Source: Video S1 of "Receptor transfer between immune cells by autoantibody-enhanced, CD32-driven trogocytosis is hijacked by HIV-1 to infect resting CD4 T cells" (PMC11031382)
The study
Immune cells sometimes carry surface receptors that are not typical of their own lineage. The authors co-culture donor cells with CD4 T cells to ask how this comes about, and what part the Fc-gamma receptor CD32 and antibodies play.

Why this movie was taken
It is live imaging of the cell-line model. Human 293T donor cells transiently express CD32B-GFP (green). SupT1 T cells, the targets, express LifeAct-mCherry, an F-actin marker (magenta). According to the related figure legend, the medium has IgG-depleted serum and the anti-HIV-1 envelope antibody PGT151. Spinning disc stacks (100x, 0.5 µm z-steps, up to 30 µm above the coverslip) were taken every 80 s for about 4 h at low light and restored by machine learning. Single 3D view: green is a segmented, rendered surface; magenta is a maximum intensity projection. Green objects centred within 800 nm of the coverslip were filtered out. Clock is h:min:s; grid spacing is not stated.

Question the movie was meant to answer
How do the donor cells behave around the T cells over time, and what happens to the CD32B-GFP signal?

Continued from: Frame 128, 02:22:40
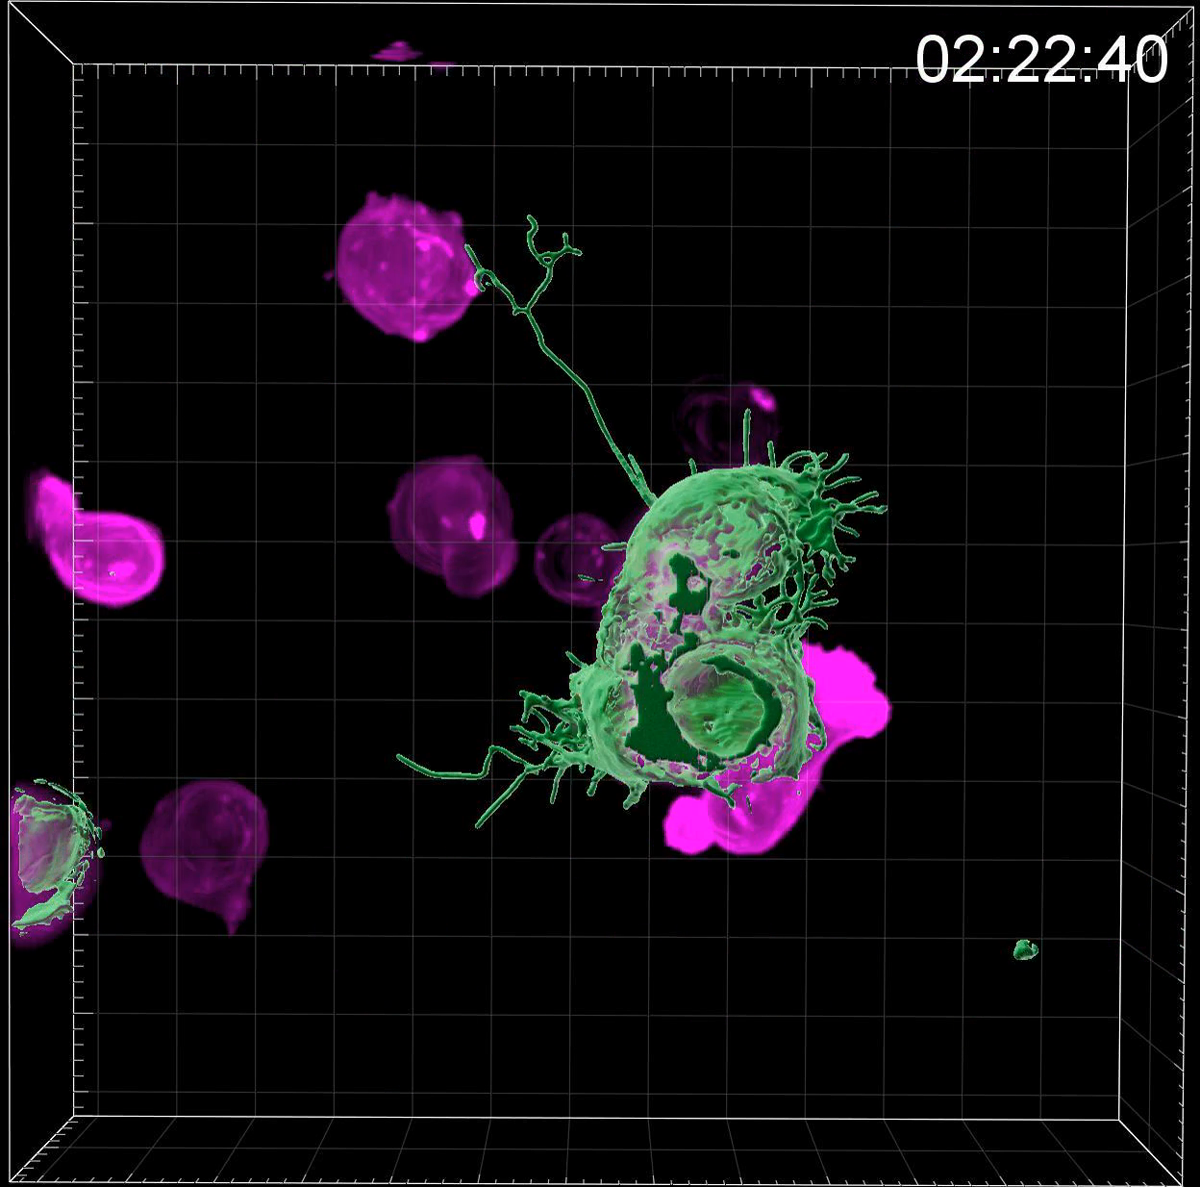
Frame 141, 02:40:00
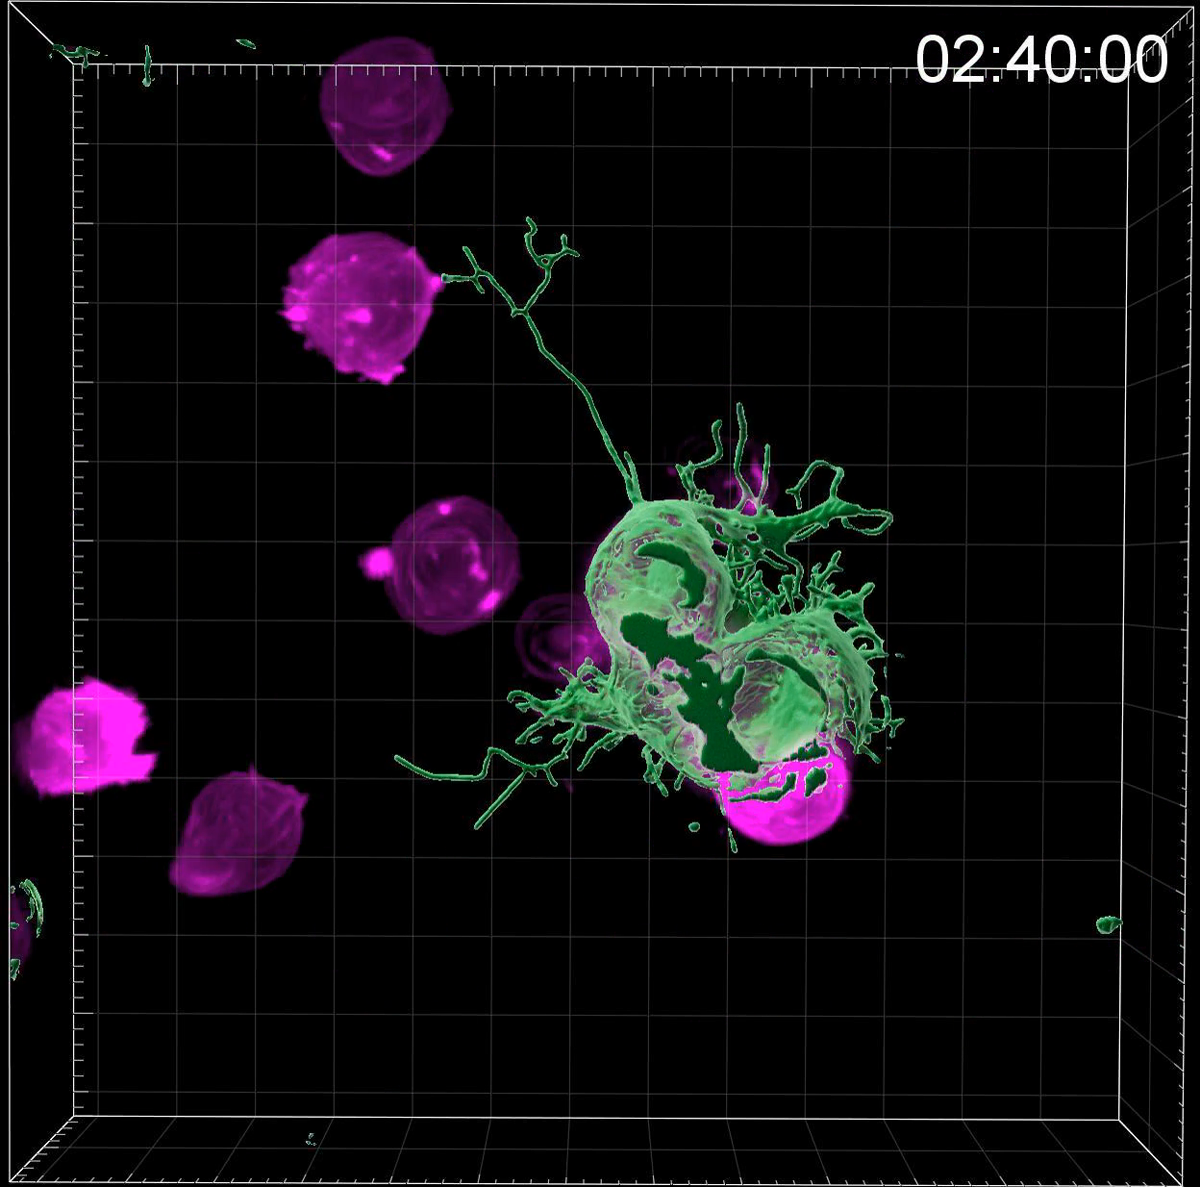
The donor's long stalk now appears to be physically held by the first T cell. As that T cell shifts away, one CD32B-positive branch straightens toward an F-actin-rich point on its edge and lengthens, ending in a bulb by 2:40, while the other tips stay put. That supports the contact suggested earlier: the T cell is probably drawing out an adhesive membrane thread. The bulb stays linked to the thread in most frames, so no lasting break is seen.

The migrating T cell stretches along the donor's flank until about 2:28, then withdraws its leading lobe and rounds up partly under the donor's rear, where lacy CD32B-positive membrane overlies it. Contact keeps drawing it back, but transfer cannot be separated from overlap.

The donor's two mounds part again, so division or two overlapping donors stay open. Its side processes grow into branched, looping sheets over a dim T cell.

The strongly F-actin-positive T cell shows a speck from 2:29 to 2:33, strengthening the case that it carries receptor. A dimmer T cell repeatedly extends and retracts necked lobes; one meets donor processes around 2:28 and leaves with no evident receptor, so brief contact again gives no detectable transfer.

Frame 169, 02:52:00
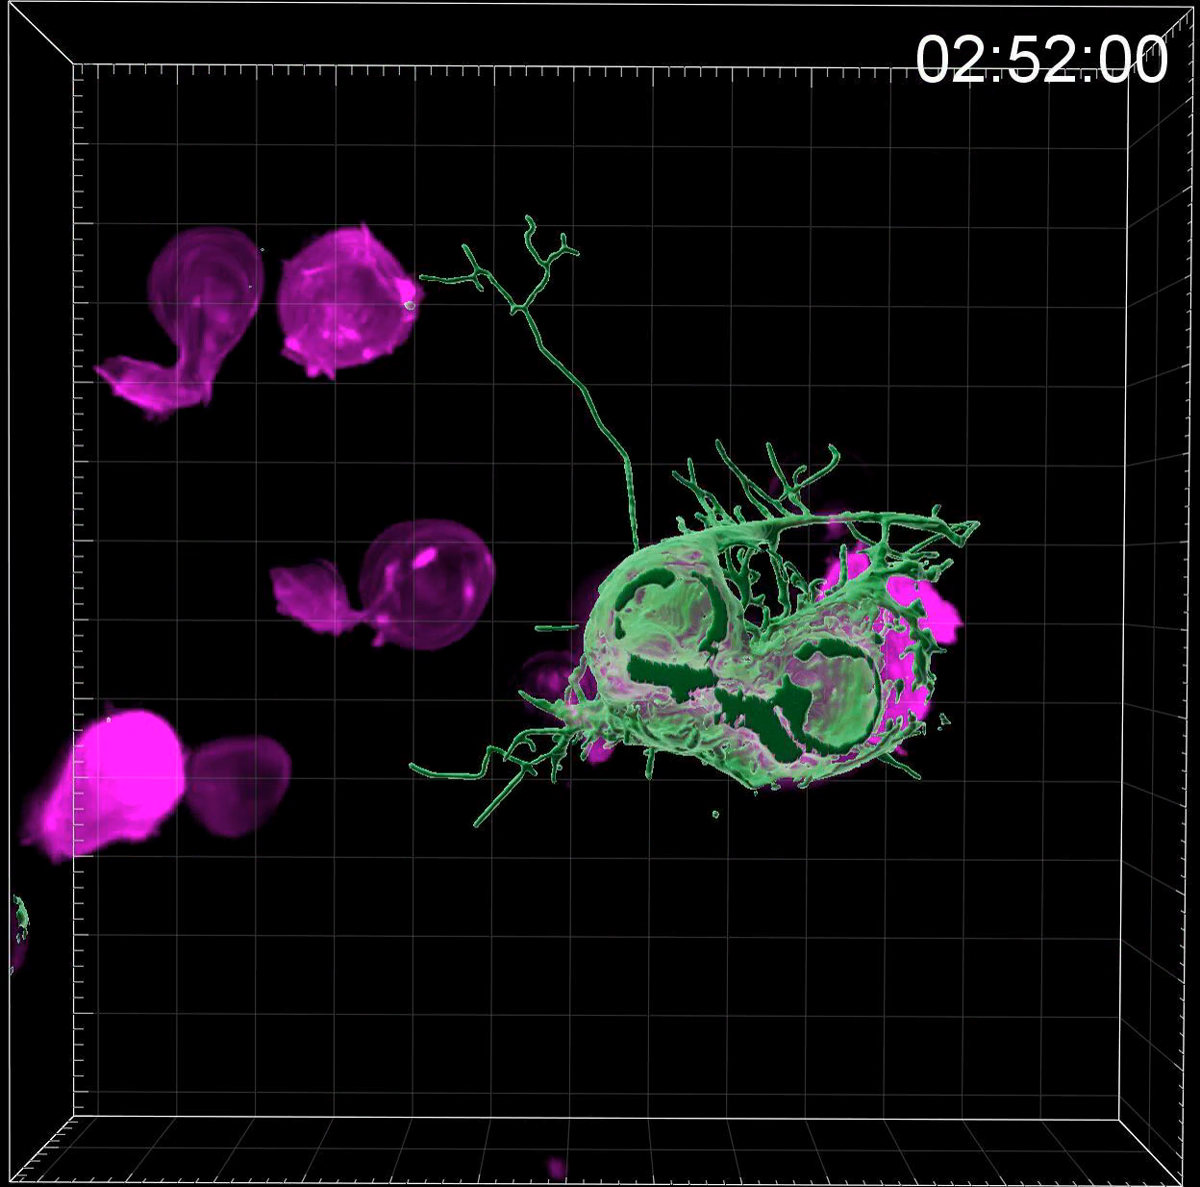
Two T cells away from the donor's body now carry CD32B-GFP. One arrives clean and presses onto the first T cell. At 2:44 it points an F-actin-rich spike at a straight CD32B-positive process from another donor at the field corner. At 2:45, where the authors mark the second transfer, two specks sit at the neck of a lobe on that side. That other donor is therefore the likeliest source, although contact and breakage fell between frames, and one of the cell's lobes also lay beside the main stalk's tip at 2:42. By 2:52 the cell has crawled away behind an F-actin-rich lobe with the two specks on its trailing side, which suggests attachment and rearward cortical flow.

The first T cell probably tears off its own piece. It draws the stalk's thread out until 2:50:40, when the thread still reaches its edge. At 2:52 a speck lies on that F-actin-rich edge while the thread's end has drawn back, leaving a gap about two speck-widths wide. A break under tension fits best, though a link too thin to render remains possible; a brief gap at 2:42 to 2:44 had closed again.

The migrating T cell squeezes from the donor's rear along the opposite flank, where CD32B-positive processes now arch past it. The donor's front withdraws but keeps its stalk. Its two mounds remain joined.

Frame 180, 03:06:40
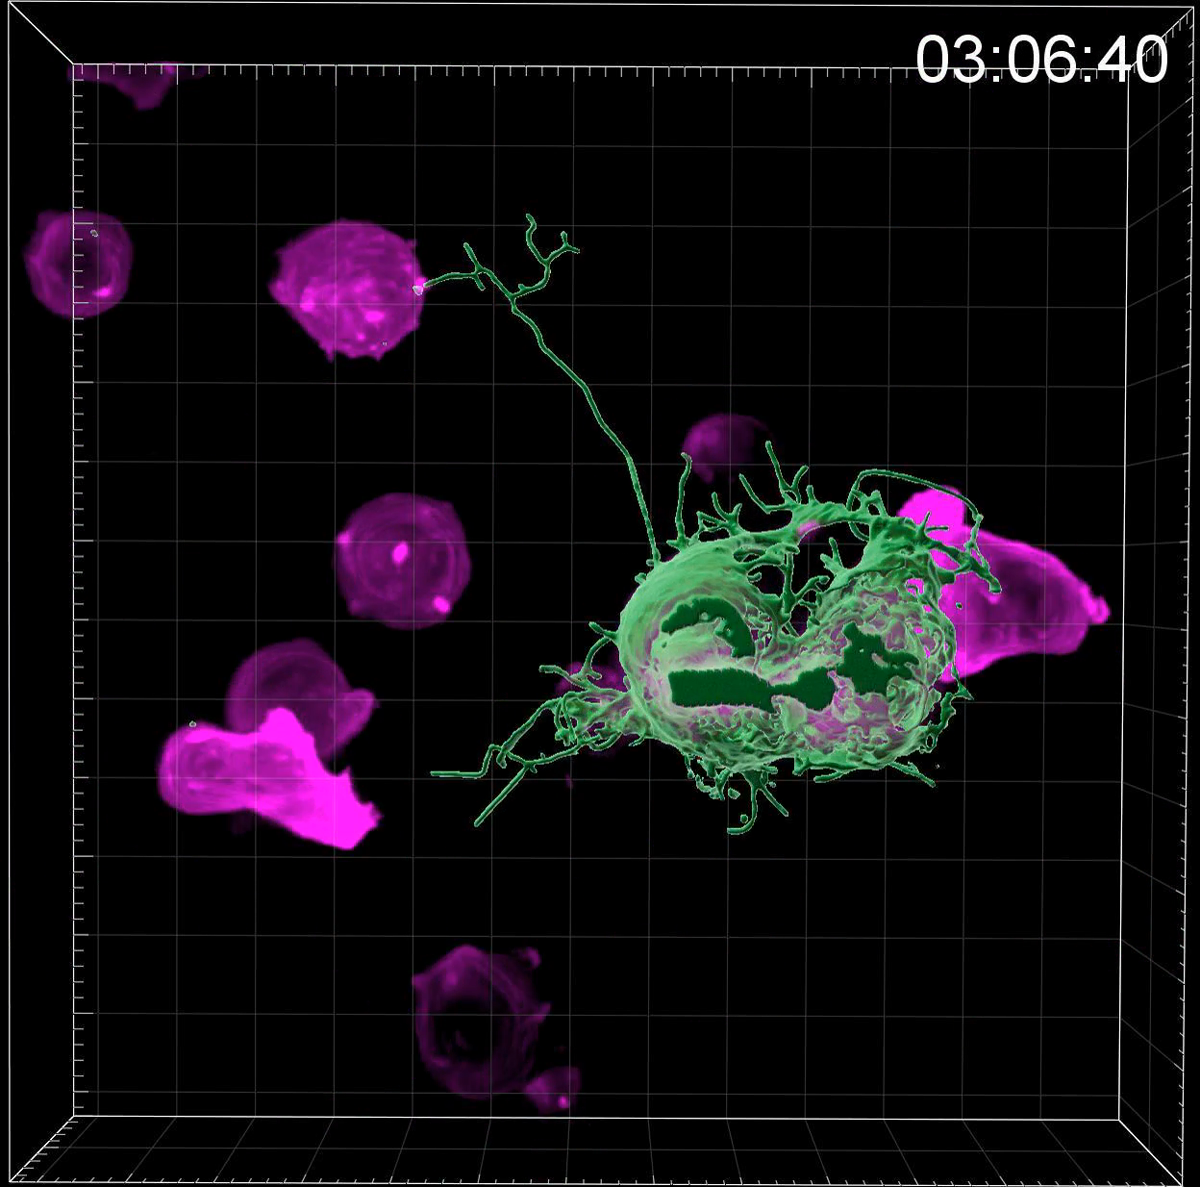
The first T cell keeps its piece of donor membrane beside the stalk. Its receptor speck stays on an F-actin-rich point at its edge and is separate from the thread's end in most frames after 2:52, with a gap of about one speck-width. The thread comes back to it around 2:56 and again at 3:06, so a fine link or repeated re-contact remains possible. Actin gathered at this point probably supports adhesion there. A second, fainter speck appears at the cell's lower edge from 3:05.

The strongly F-actin-positive T cell gives better evidence of carriage. It rounds up, then by 3:06 sends a broad lobe toward the donor, with a CD32B-positive speck at its trailing end. A speck also lay opposite its earlier lobe, as rearward cortical flow would predict, though identity and source are unproven. The T cell from the marked second transfer crawls to the field edge and rounds up, with a speck still overlying it.

The migrating T cell pulls clear of the donor by 3:04, then touches its processes again within three minutes, still without evident receptor. The donor shifts slightly toward that flank, keeping its stalk and joined mounds.

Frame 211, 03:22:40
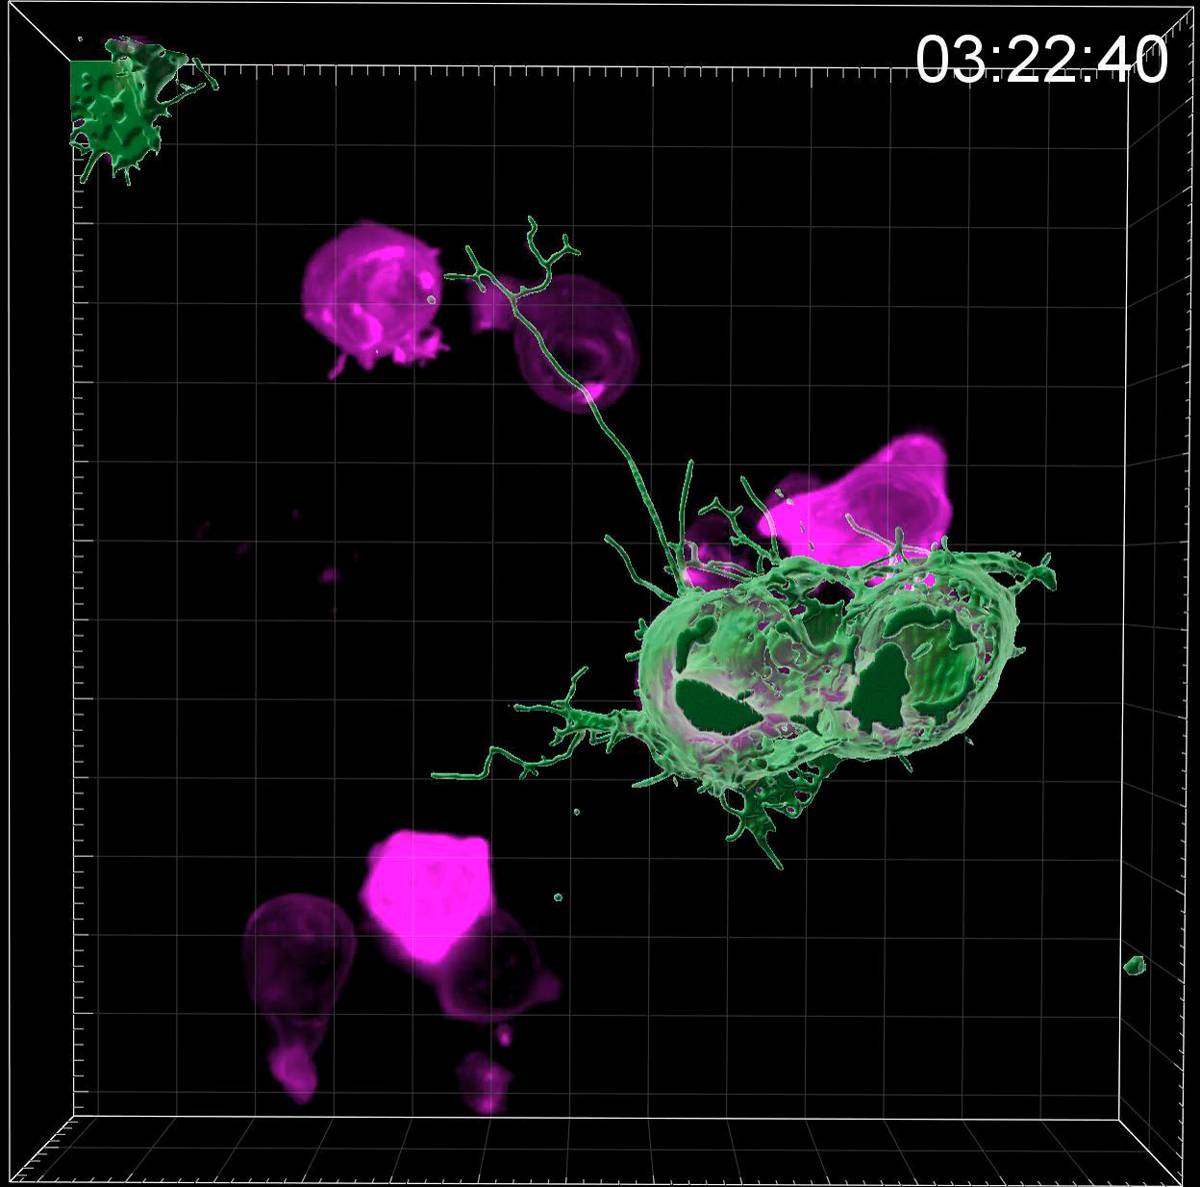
The first T cell holds its piece of donor membrane while the thread keeps brushing it, and this is the best-supported transfer so far. After touching at 3:06 to 3:08, the thread's end and the CD32B-GFP speck are separate in every frame from 3:09. They are already apart at 3:16, where the authors mark the third transfer, and the gap roughly doubles by 3:22. Because a gap was first seen at 2:52, the label marks a transfer that had probably begun earlier. The thread probably broke near its adhesive tip, as in trogocytosis, but the break is not seen and an unrendered link remains possible.

The strongly F-actin-positive T cell extends a narrow lobe to another donor process at 3:16, then withdraws and becomes compact. By 3:20 the touched branch has gone, so it either tore or retracted, and a new fragment lies nearby. This T cell's own speck is visible in several frames from 3:08 to 3:14, before that contact, and faintly at 3:21, so it came in with receptor.

The migrating T cell squeezes along or under the donor, probably re-emerging on the flank nearest the stalk. Fine specks overlie it, possibly bits of filopodia.

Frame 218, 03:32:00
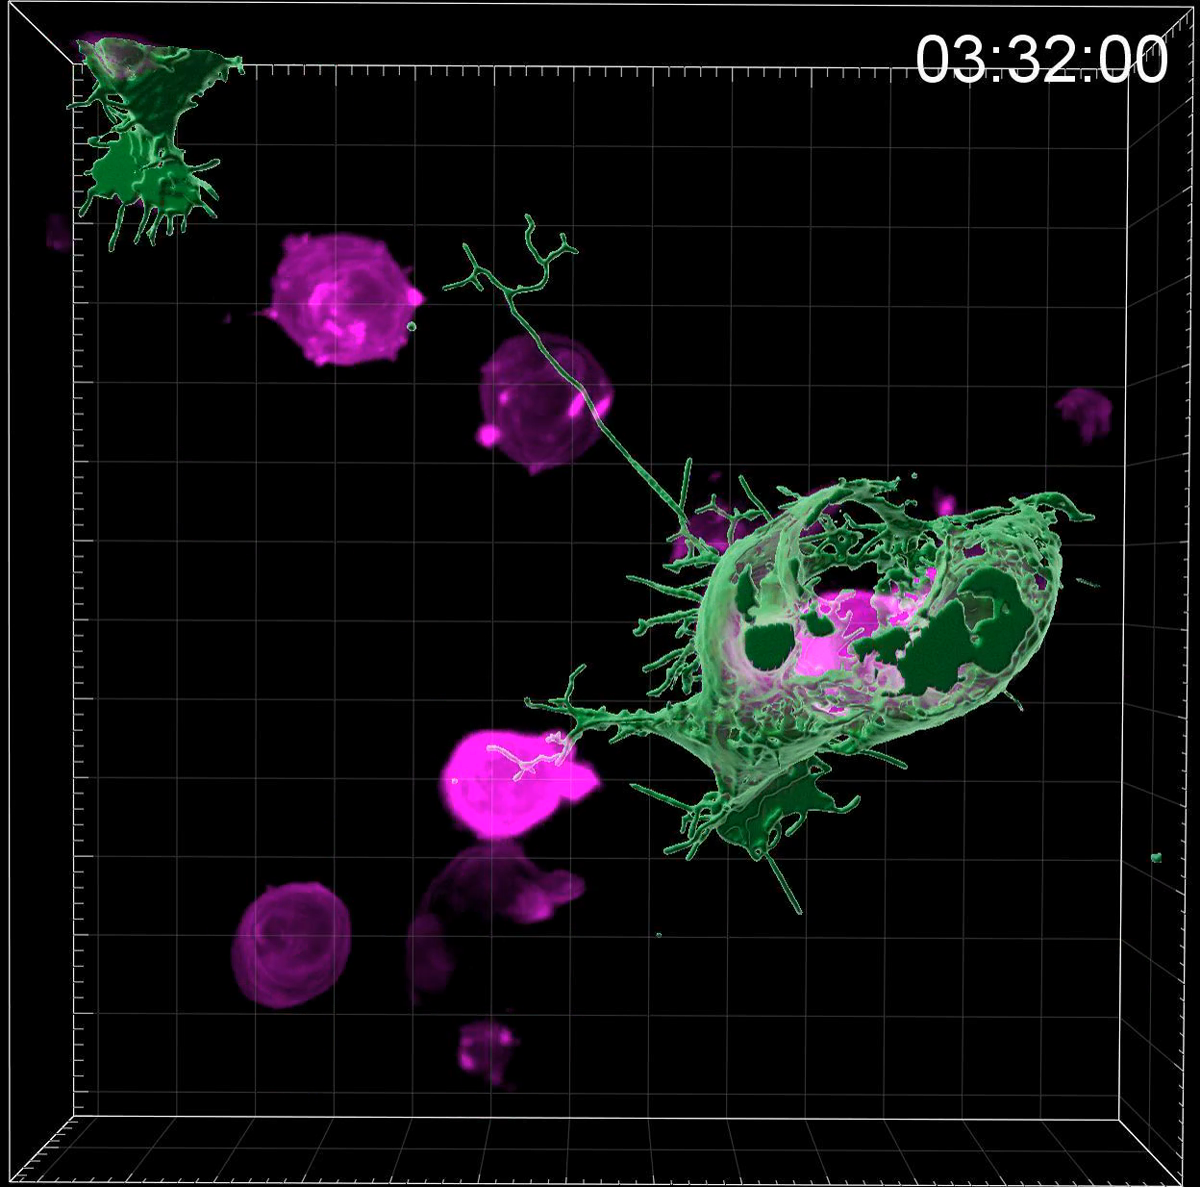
The migrating T cell pushes into the donor's territory instead of passing along its flank. From 3:25 its F-actin shows through an opening between the two mounds, and by 3:29 its body lies there beneath an arch of CD32B-positive membrane. It probably wedges through a gap or under the donor; projection cannot show whether it is engulfed. The widened opening keeps two overlapping donors possible.

The strongly F-actin-positive T cell stretches to the donor's side process by 3:28, then rounds up beneath it within about a minute. The process tip bends and bunches over this cell, suggesting adhesion. A receptor speck rides on its far side from 3:24 to 3:28, before this contact, and again from 3:30 to 3:33, supporting carriage of receptor that this process did not supply.

The first T cell moves farther from the stalk tip with its speck still at its edge, strengthening its transfer. Another T cell shifts beneath the stalk while F-actin-rich spots stay where they cross. The stalk bows toward that cell at 3:28 and straightens within three minutes, so the T cell probably grips and pulls it before letting go.

